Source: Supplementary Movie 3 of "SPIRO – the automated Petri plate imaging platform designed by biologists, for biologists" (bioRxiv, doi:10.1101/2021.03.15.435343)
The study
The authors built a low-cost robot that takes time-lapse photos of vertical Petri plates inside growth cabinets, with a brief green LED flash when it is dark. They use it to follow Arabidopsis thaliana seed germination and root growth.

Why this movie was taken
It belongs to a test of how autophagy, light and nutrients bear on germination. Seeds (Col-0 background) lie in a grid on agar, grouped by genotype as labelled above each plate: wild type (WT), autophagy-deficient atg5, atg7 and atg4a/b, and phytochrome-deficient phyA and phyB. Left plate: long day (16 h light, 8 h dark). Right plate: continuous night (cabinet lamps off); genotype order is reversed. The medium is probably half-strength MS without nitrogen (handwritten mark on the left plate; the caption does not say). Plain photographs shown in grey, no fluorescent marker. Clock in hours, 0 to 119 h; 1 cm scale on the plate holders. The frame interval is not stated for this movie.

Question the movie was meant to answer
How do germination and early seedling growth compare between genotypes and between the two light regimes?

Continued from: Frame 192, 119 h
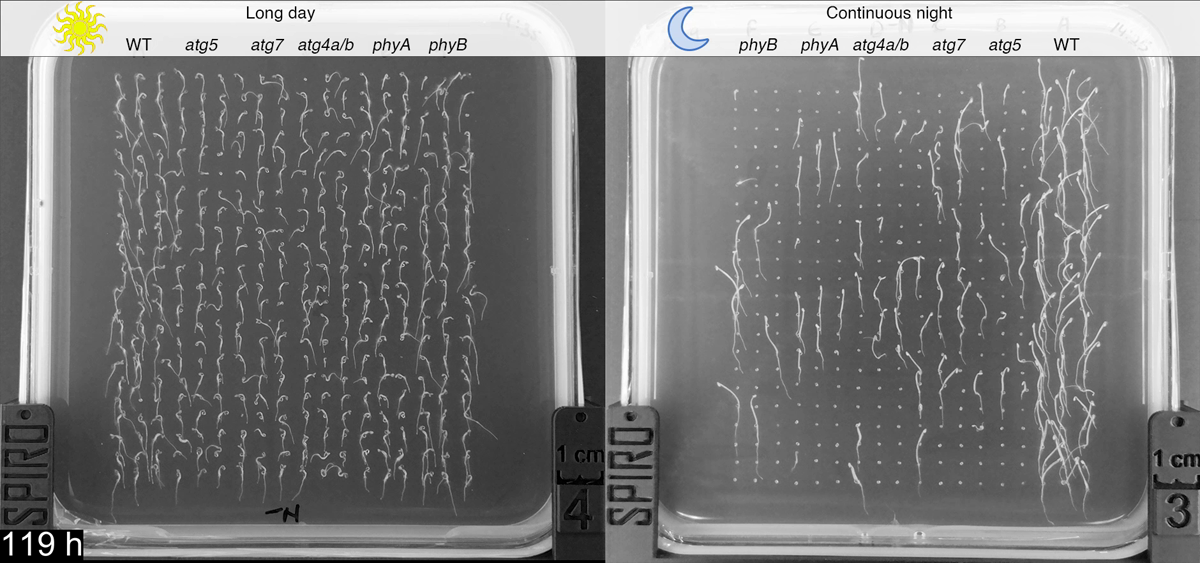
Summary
Germination starts when embryo growth, promoted by gibberellin and restrained by abscisic acid, overcomes the endosperm; known biology says active phytochrome favours gibberellin by removing PIF1. One dark atg7 seed germinated first, its radicle showing at 39–40 h; long-day radicles followed from about 50 h. Many long-day WT and atg radicles emerged together during the 54–63 h night, so those embryos were already committed and probably fed by stored oil and protein. Long-day phyA lagged, emerging mainly after 67 h. By 88 h at least 80% of long-day seeds of every genotype had germinated, whereas in darkness WT was nearly complete and about three quarters or more of each mutant group remained enclosed. From about 82 h, dark WT seedlings raised their closed cotyledons clear of the seed coat on long hypocotyls, consistent with PIF-driven etiolation. Long-day shoots stayed short, some parting their cotyledons after 101 h, while roots grew downward, more slowly in the atg lines.

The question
The movie answers partly. Long day allows most seeds of all genotypes to germinate, while continuous night supports nearly full germination only in WT (63, 88 and 119 h). None of the mutations abolishes germination. Long-day phyA is delayed (63 h against 77–88 h); the atg lines are not. After emergence, however, atg seedlings lag: in the 25 h following each seed's own emergence in long day, WT, phyA and phyB gain about 3 mm but atg5, atg7 and atg4a/b about 2 mm, so age does not explain it. Established dark phyB seedlings grow at least as long as WT. The movie does not show why: atg seeds store less 12S globulin (PMC6018931), seed lots may differ, phyA and phyB share the dark germination deficit with intact autophagy, and no nitrogen-replete plate is shown.

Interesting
Autophagy appears dispensable for emergence in long day yet needed for full seedling growth, in three independent lines. Good confidence in the pattern, low in the cause. Repeat with nitrogen, with sugar, and with atg embryos from heterozygous mothers, which would separate recycling in the seedling from reserves set in the mother plant.

Dark mutant seeds divide into seedlings that keep growing and seeds that mostly stay shut; only about a dozen emerge after 88 h. The rest may be entering secondary dormancy; death is less likely, given long-day germination, if lots match. Emergence also looks patchy: phyA seedlings cluster in the same rows and phyB mostly in the outer columns, which could be local light, moisture or chance. Move shut seeds to light or gibberellin, test viability, and randomise positions with matched, after-ripened lots.

Long-day emergence surged during the third night, but dark seeds surged at the same clock time, or slightly earlier, with no day-night cycle. That favours a fixed delay after imbibition over gating by dusk. Moderate confidence, since the flash is not excluded as a cue. Shift dawn relative to plating, and test clock mutants: gating would move emergence, a fixed delay would not.

